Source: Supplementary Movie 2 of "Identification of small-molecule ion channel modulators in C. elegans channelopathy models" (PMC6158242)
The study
The authors express modified versions of the human hERG potassium channel in C. elegans and ask whether worm behaviour can serve as a readout in screens for small molecules that act on the channel.

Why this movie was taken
It belongs to a set of three showing the phenotype of different strains: wild-type N2 (Movie 1), hERG chimera/A536W (this movie) and hERG chimera/A536W/A561V (Movie 3). These worms carry a human-worm chimeric channel (hERG transmembrane and cyclic nucleotide-binding domains, with the N- and C-termini of the worm channel UNC-103), expressed from the unc-103 promoter. The A536W gain-of-function mutation shifts channel activation to more negative voltages. The transgene carries a GFP tag and mCherry is co-expressed, but this appears to be a transmitted-light view with no fluorescence shown. Single panel, several worms in the field. No clock or scale bar is visible; the frame interval and exact worm age are not given for the movie, and many frames are repeats.

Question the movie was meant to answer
How do worms expressing this channel behave, in particular how do they move?

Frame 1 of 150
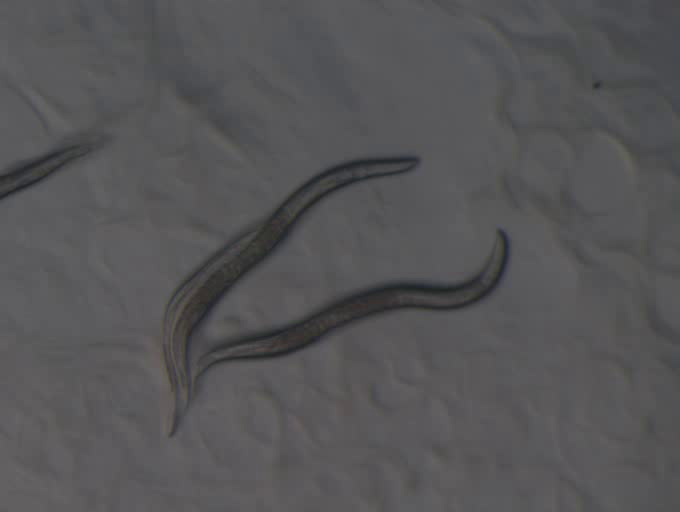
The system is the worm's locomotor circuit. In C. elegans, cholinergic motor neurons excite body-wall muscle on one side while GABA neurons relax the opposite side, and alternating dorsal and ventral contractions travel along the body as a wave that pushes against the agar. Potassium channels set how readily these cells fire: UNC-103, the worm's ERG channel, acts in neurons and muscle to restrain excitability. Here the unc-103 promoter drives a human-worm hERG chimera carrying A536W, which opens at more negative voltages. Extra potassium efflux near rest should hold cells hyperpolarized, so the prediction is weak or sluggish movement, as in unc-103 gain-of-function mutants, and the movie tests this.

At the start, two worms lie largely in view with their tapered, probably tail, ends close together, and a third enters at the edge. A narrower, pale companion, probably a fourth worm, lies pressed along the rear half of the upper worm: its outline steps out from the upper worm's flank and runs on into a thin tip beyond the two tails, so that tip is more likely the companion's end than the upper worm's tail. The bodies hold smooth bends, so muscle tone or earlier movement has shaped them; the lower worm curls most strongly at its far end, probably the head. The dark midbody is intestine, dense with granules. A posture alone cannot separate a paused wave from a crawling one, so motility is still unknown.

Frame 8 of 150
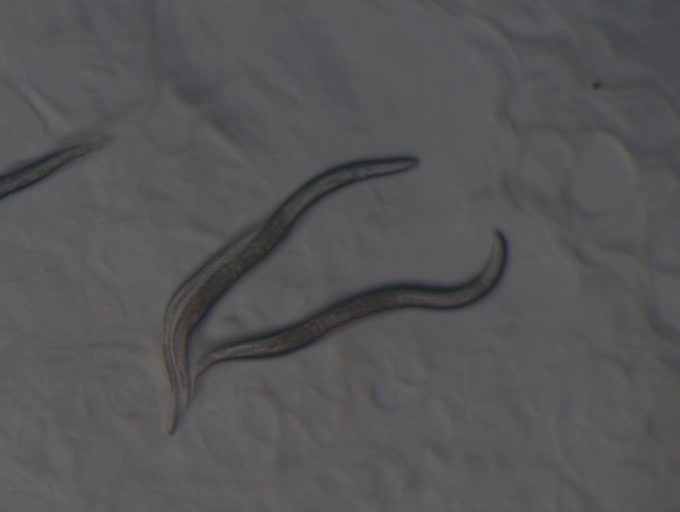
The locomotor circuit sends no propagating wave through any of these bodies over this interval. Both worms in full view keep the same bends in the same places, neither advances nor backs up, and the animal at the edge stays put. The curled tip of the lower worm shifts by a fraction of its own width at most, too little to count as a head sweep.

Holding a bend does not show that the body muscles are being driven rhythmically. In worms whose muscles are inhibited, internal elasticity straightens the body (PMC8560089), so something must resist that here: either the grip of the moist agar or a steady, low muscle tone on one side. The stillness fits the idea that A536W channels hold excitable cells too hyperpolarized to drive the alternating contractions. It is weak evidence so far: the real time covered is unknown, some frames are repeats, and a healthy worm can also pause briefly.

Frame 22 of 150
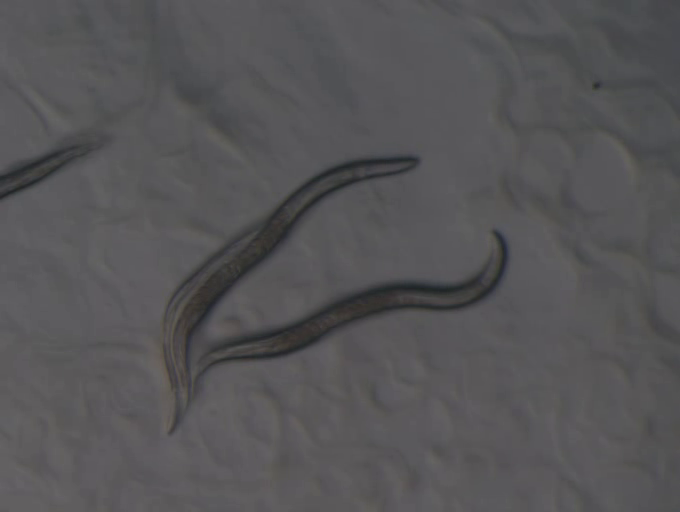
The body-wall motor circuit still produces no travelling wave. The two worms in full view keep every bend in place, and the animal at the edge does not advance. Movement is confined to the curled, probably head, end of the lower worm, where the very tip turns about 10° further into its existing curve late in the interval while the body behind it stays fixed. It is small, a twitch rather than a head sweep, but it exceeds any shift of the background.

The deeper curl means that some muscle at that tip can still contract, because recoil would open the hook, so the worm is not wholly paralysed. In C. elegans, head muscles receive much of their drive from nerve-ring neurons, separately from the cord motor neurons that drive the body, so a small head flexion need not start a body wave. Several animals staying still together fits A536W damping excitability better than one worm's chance pause, but shared quiescence is not excluded.

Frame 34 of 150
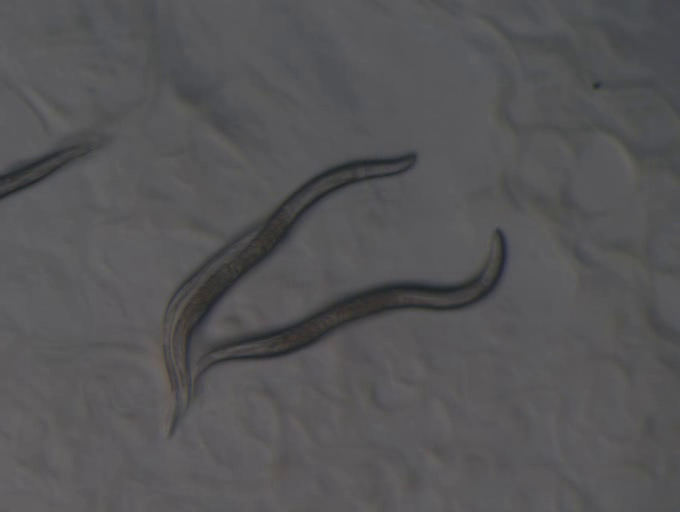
The head motor circuit is active in both fully visible worms while the body circuit stays silent. The upper worm's blunt front end, straight before, bends at its tip by about 10° away from the lower worm. The lower worm's head tip eases out of its hook, undoing the extra curl it had just made and opening past it. Behind each head, the bends stay in place and no wave passes back along the body.

These flexions are small but persist, and the animals move differently against a still background, so this is not stage drift. They show that at least some head muscle can still contract and relax.

The split between head and body suggests that A536W limits movement without causing complete paralysis. Head muscles or their neurons may carry less chimeric channel, or receive enough excitation to overcome its hyperpolarizing current, while drive to the body falls short. The movie cannot separate a nerve from a muscle block, and healthy worms also make small head movements while pausing.

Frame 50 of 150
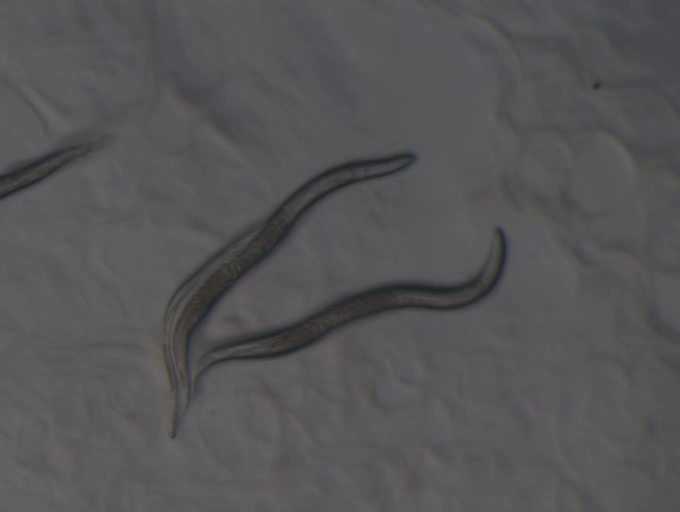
The head motor circuit of the upper worm remains the clearest site of activity, and the body circuit still sends no wave. The bend at this worm's front tip holds and then eases by about half, while the base of the head just behind it turns a few degrees to the same side. The neck and midbody keep their curves. The lower worm's head holds its partly opened hook, and the edge animal does not advance.

The easing at the tip could come from the contracted muscles relaxing, from their opponents contracting, or from elastic recoil; only the second needs new excitation. Recoil alone would carry the whole head back, yet its base turns further out, so the contraction has probably shifted slightly backward within the head before it fades at the neck. The thin tip beyond the tails, probably the companion's end, also swings slightly toward the lower worm.

A bend that does not spread past the head fits A536W channels keeping body motor neurons or muscle below the level needed to carry a wave. Persistent stillness in all the animals makes a chance pause less likely, though real time is unknown.

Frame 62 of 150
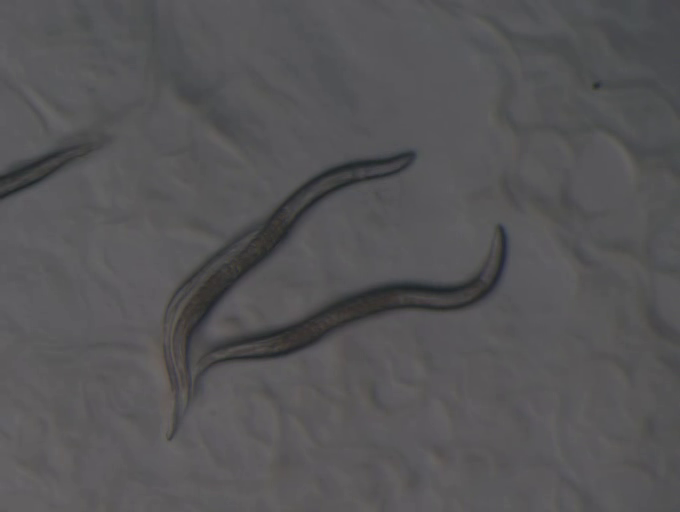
Head muscles of both fully visible worms are active again while the bodies stay silent. The lower worm's hook, which had paused, resumes opening by about 10°, mostly late in the interval. The upper worm's front tip, nearly released at first, turns about 5° further away from the lower worm. The midbodies keep their bends, and the edge animal does not advance. The thin tip beyond the tails hardly moves.

The renewed bend of the upper head cannot be elastic recoil, which would straighten it, so some muscle there is being excited afresh. The lower head's opening could be recoil as its contracted side relaxes, or a weak pull by the opposite side.

The thin ends also need less force to bend than the midbody, so weak contraction everywhere could show only at the tips. A536W may therefore lower excitability throughout the body rather than sparing the head, as I suggested earlier.

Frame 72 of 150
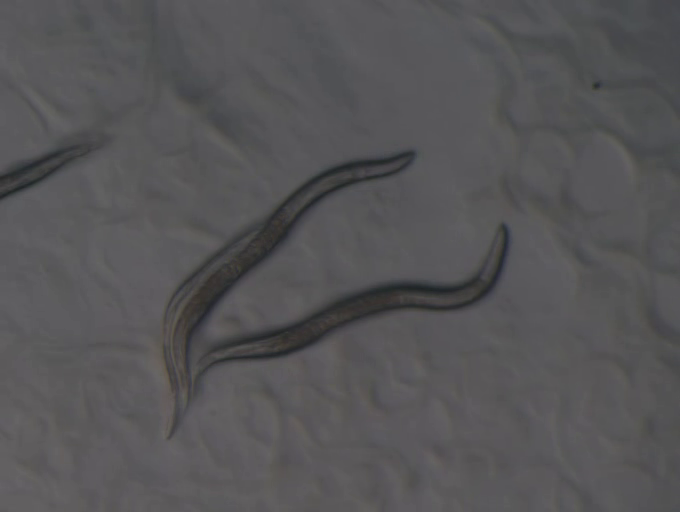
The lower worm's head muscles are still slowly changing their balance, and this is the clearest motor output in the interval. Its hooked head swings outward in small steps, always in the same direction, so the front becomes straighter while the curve just behind it and the whole midbody hold. The upper worm's head keeps its slight bend, the thin tip beyond the tails barely moves, and the edge animal stays put.

This hook has opened in bouts with a pause between them. In crawling worms, head muscles on opposite sides alternate, and that rhythm normally leads into the body wave. Here one side seems to give way gradually, either because its muscle is relaxing or because the opposite side is contracting weakly; elastic recoil could add to it. A536W current could produce this by keeping neurons or muscle too hyperpolarized to switch sides sharply, but without a known frame interval I cannot say how slow the movement really is.

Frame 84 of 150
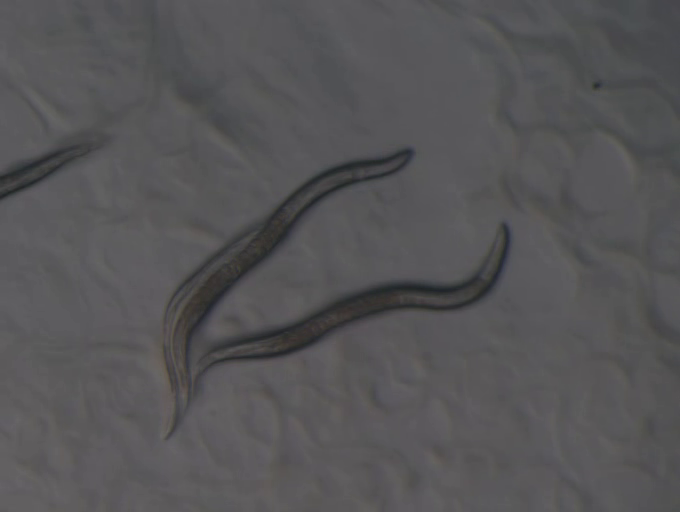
The head muscles of the upper worm make their strongest bend so far. The front tip turns further toward the side it already favoured, peaks shortly before the end of the interval at nearly 20° to the base of the head, and then the base itself begins to turn the same way; the neck behind does not follow. The lower worm's head keeps opening outward, but more slowly. The thin tip beyond the tails curves slightly further away from the lower worm. No midbody bend moves along any body, and the edge animal stays put.

The upper head's deepening bend needs contraction on one side, since recoil would oppose it. The lower head's opening has slowed without swinging back, so it does not yet look like half of a head rhythm; it could be passive recoil nearing balance or weak excitation that comes in bouts. Both fit A536W channels limiting excitation, though neither shows which cells are held back.

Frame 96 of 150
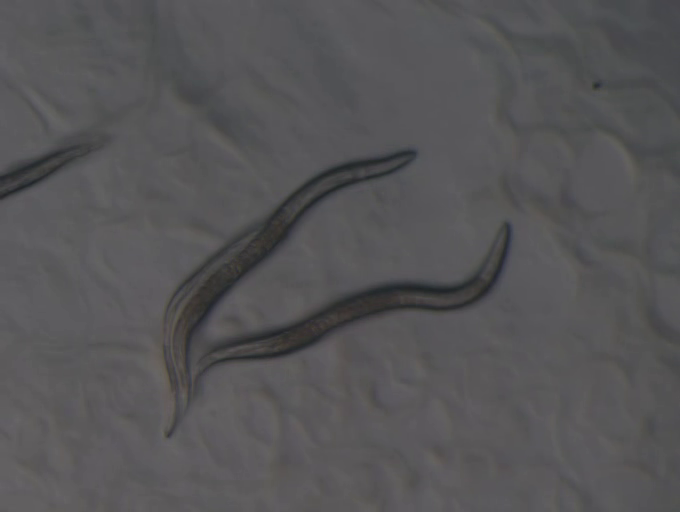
The head motor circuit of the upper worm now releases the bend it had been deepening. Its front tip unbends in small steps, mostly by the middle of the interval, while its neck and midbody stay fixed. This is the second bend and release at this head, so its muscles can be activated repeatedly. The tip comes nearly into line with the base of the head, but the base has turned outward with the bend and stays there, so the head does not return to where it first pointed. It never crosses to the opposite side. One muscle group probably contracts and then relaxes at the tip, helped by recoil, while a little tone remains at the base, instead of the two sides alternating fully.

The lower worm's head opens very slightly further. The thin tip beyond the tails reaches its furthest point away from the lower worm and changes late in the interval from a fine point to a broader, darker end, probably by lifting or rolling. The midbodies and the edge animal show no change.

Repeated small flexions that do not recruit the body fit A536W current limiting excitation without abolishing it. Whether the shortfall lies in head-to-body signalling, in motor neurons or in muscle remains open.

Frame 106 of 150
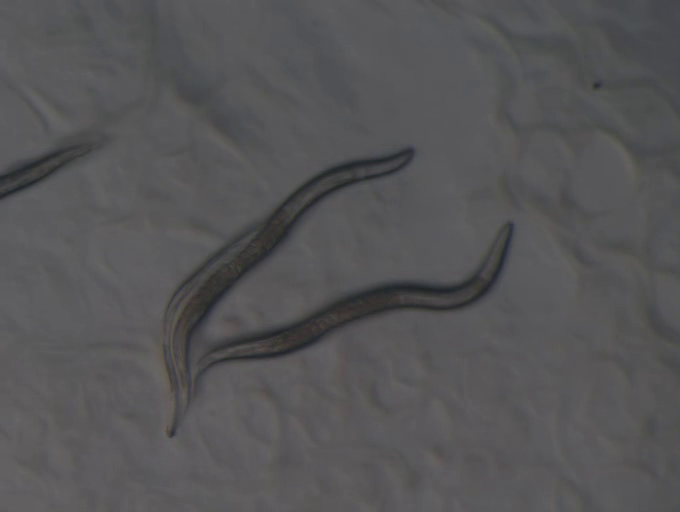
The head muscles of the upper worm are excited again, bending its front tip away from the lower worm. The bend builds in small steps and is clearest in the second half of the interval. It runs against the curve of the neck, which stays fixed, so the contraction is confined to the most anterior muscles. Another bend after the last release shows that this head can be re-excited, but the activity still does not recruit the body.

The lower worm's head keeps opening outward, about as far as the upper worm's head bends. The thin tip beyond the tails turns back toward the lower worm, opposite to its earlier drift. The upper worm's tail beside it does not move, so a push from that neighbour is unlikely; recoil from the outward position or weak muscle activity could each explain it. The midbodies and the edge animal do not travel.

Local, repeated flexions without a wave still fit A536W current reducing excitability rather than abolishing it. The affected cells cannot be identified from posture alone.

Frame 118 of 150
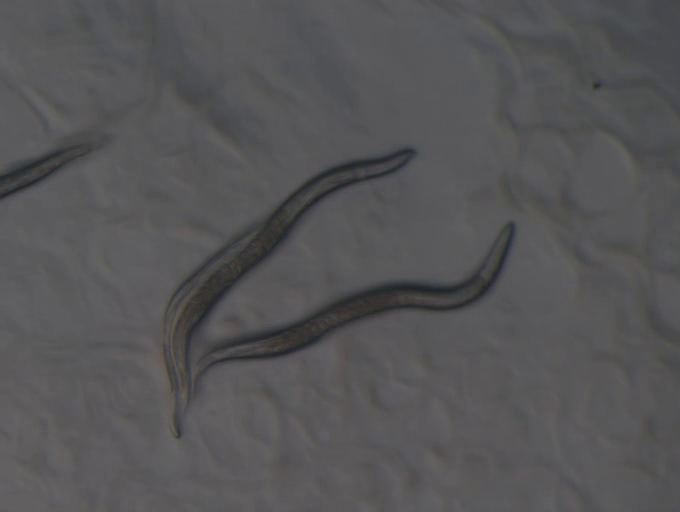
Muscle at the thin tip beyond the tails is now the clearest source of movement, while the body circuits remain silent. The tip swings steadily toward the lower worm by most of its own width and ends up straighter, with a rounded, blunt end. It has now moved to both sides of its starting line, which recoil alone would not do, so its muscles are probably being excited. The upper worm's tail lies still beside it, so the tip is probably the narrow companion's end; the blunt shape suggests a head. If so, a third animal in this group also moves its head while its body stays still.

The upper worm's head reaches the peak of its bend and largely holds it, and the lower worm's head opens outward only marginally. No midbody bend travels, and the edge animal does not advance. Slow, local movement without a wave still fits A536W current limiting excitation without silencing every muscle.

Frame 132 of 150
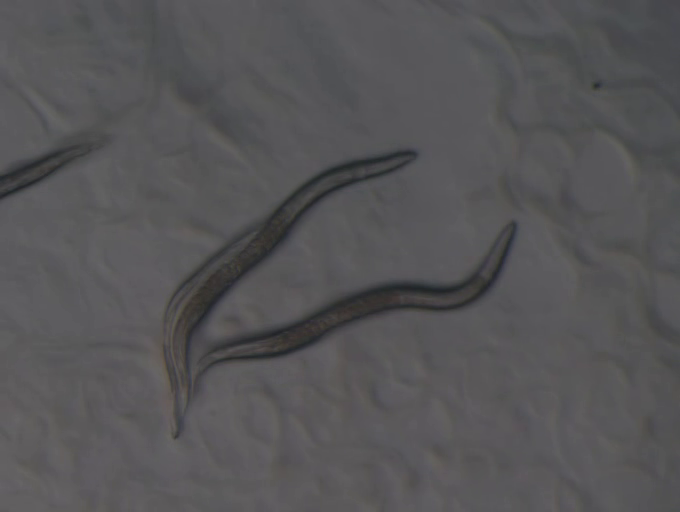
The head muscles of the upper worm let go again: the front tip, which had been bent away from the lower worm, unbends in small steps through the interval and ends nearly in line with the neck. This is the third bend and release seen at this head, so excitation there is intermittent but recurrent. The tip stops near straight instead of swinging through to the other side. Relaxation plus recoil would explain the tip, but the base of the head keeps the outward turn it gained earlier, so some tone or grip still holds it there.

The neck and midbody keep their curves throughout, so neither the contraction nor its release spread into a body wave. The lower worm's head opens outward only marginally. The thin tip, probably the companion's head, ends its swing toward the lower worm and its very end starts to curl back. The edge animal does not advance.

Cells that can fire repeatedly yet never recruit the body fit A536W current raising the threshold for activity, probably in neurons, muscle or both.

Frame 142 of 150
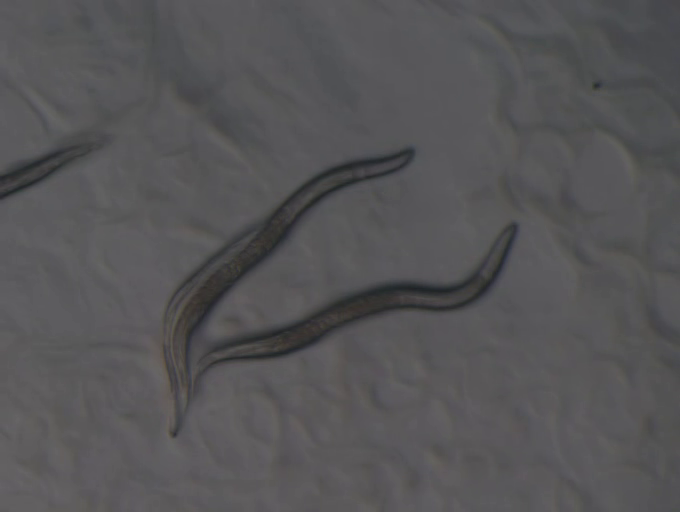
The head muscles of the upper worm are excited once more. Its front tip, nearly straight after the last release, turns away from the lower worm again, mostly in the second half of the interval, while the neck keeps its opposite curve. Because this repeats the direction of the previous bend, the same muscle group is probably being activated again, with release in between, instead of alternating with its opponents as in a full head swing. Recoil toward straight cannot explain this renewed bend, so some excitatory drive must persist at the head.

The thin tip, probably the companion's head, swings back away from the lower worm by about a third of its width, a clear reversal. The lower worm's head opens only marginally, near the limit of detection. The midbodies hold their curves and the edge animal does not advance.

Recurrent local contraction without propagation still fits A536W reducing excitability, though posture in this strain alone cannot show that the channel is the cause.

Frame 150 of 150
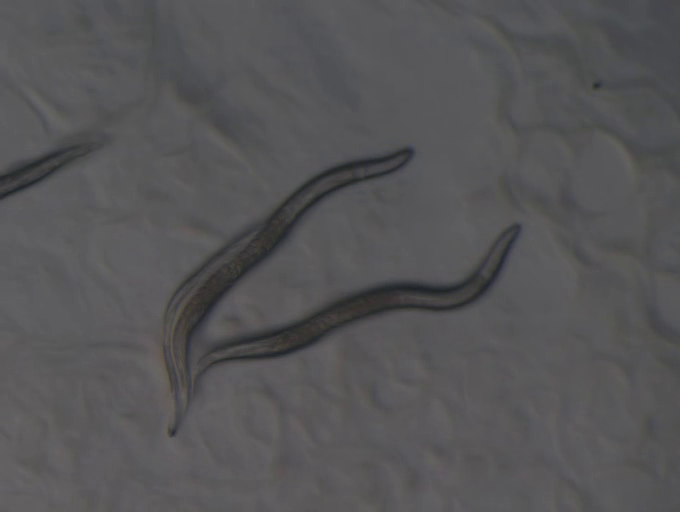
The lower worm's head muscles complete a change of side as the movie ends: the head swings further outward, so its old hook is gone and the very tip now turns slightly the opposite way. Recoil would stop at straight, so the opposing muscles are probably contracting, though weakly. The upper worm's head reaches the peak of its renewed bend and just begins to ease. The thin tip, probably the companion's head, continues away from the lower worm. The midbodies keep their curves and the edge animal does not advance.

Across the whole movie, no animal crawls and no body wave appears, yet the heads bend repeatedly. The motor system is therefore severely underactive but not fully paralysed. The probable cause is A536W channels opening near rest, with the extra potassium efflux opposing depolarization in neurons, muscle or both. Such a strong movement defect could make a useful screening readout, since a compound blocking the channel should restore crawling, though no drug is tested here.

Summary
Worms crawl when motor neurons excite muscle on one side and relax the other, sending alternating bends along the body. Potassium channels restrain this excitability. A536W makes the chimeric channel open at more negative voltages, so excess potassium efflux should hold neurons or muscle below threshold.

Throughout frames 1–150 (about 75 distinct images), the midbodies kept their bends, no wave travelled and no animal crawled. Muscle activity was confined to the ends. The upper worm's head bent four times to the same side, peaking near frames 35–40, 79, 111 and 146, with releases near 53, 95 and 131. The releases were only at the tip: the base of the head turned about 7° outward in steps and stayed there. The lower worm's head, after curling slightly around frame 22, opened in bouts from a hook until its tip turned slightly the other way by 150. A thin tip beyond the tails, probably the head of a narrow companion worm, swung away from the lower worm by 97, back past its start by 125, then away again by 150. Excitation therefore persisted locally but never recruited the body.

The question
These worms barely move: they stay in place, make small, intermittent head flexions and produce no body wave. The movie answers how they behave clearly for the animals and period shown. Frames 1, 84 and 150 show the unchanged midbodies; 34, 84, 118 and 150 show the head changes, so the animals are not fully paralysed.

The companion movies strengthen the link to the channel. Over similar numbers of images, most wild-type worms (Movie 1) crawl with full body waves, and many A536W/A561V worms (Movie 3) also travel. In mammalian cells, A561V stops hERG reaching the membrane and suppresses normal subunits (PMC6127669), so the second mutation probably restores movement by removing the excess current. Few animals, unknown real time, unknown transgene levels and no touch stimulus still limit the conclusion.

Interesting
1. Heads flex while bodies stay still, in two animals and probably a third. Head neurons or muscle might escape the block, or weak contraction everywhere might bend only the thin ends. The dissociation is clear, its cause uncertain. Calcium imaging of head and body muscle, motor-neuron optogenetic stimulation, and neuron- or muscle-specific expression could separate these.

2. The upper head bends to one side at fairly regular intervals of about 32–44 frames and never crosses over, while the lower head changes side only once, slowly. A rhythm may persist at the head while alternation between opposing muscles is weakened. Recoil, which straightens worms whose muscles are inhibited (PMC8560089), can explain the tip's return but not the base's lasting turn. I am moderately confident of the pattern in these animals, but not that it is general. Timed recordings of many worms with dorsal and ventral calcium imaging would test it.

3. Contact between the animals is not followed by visible withdrawal. Touch sensing might be reduced, or motor output might fail after normal sensing; steady contact may also be too weak a stimulus. Confidence is low. Controlled touch with touch-neuron calcium imaging would distinguish these.

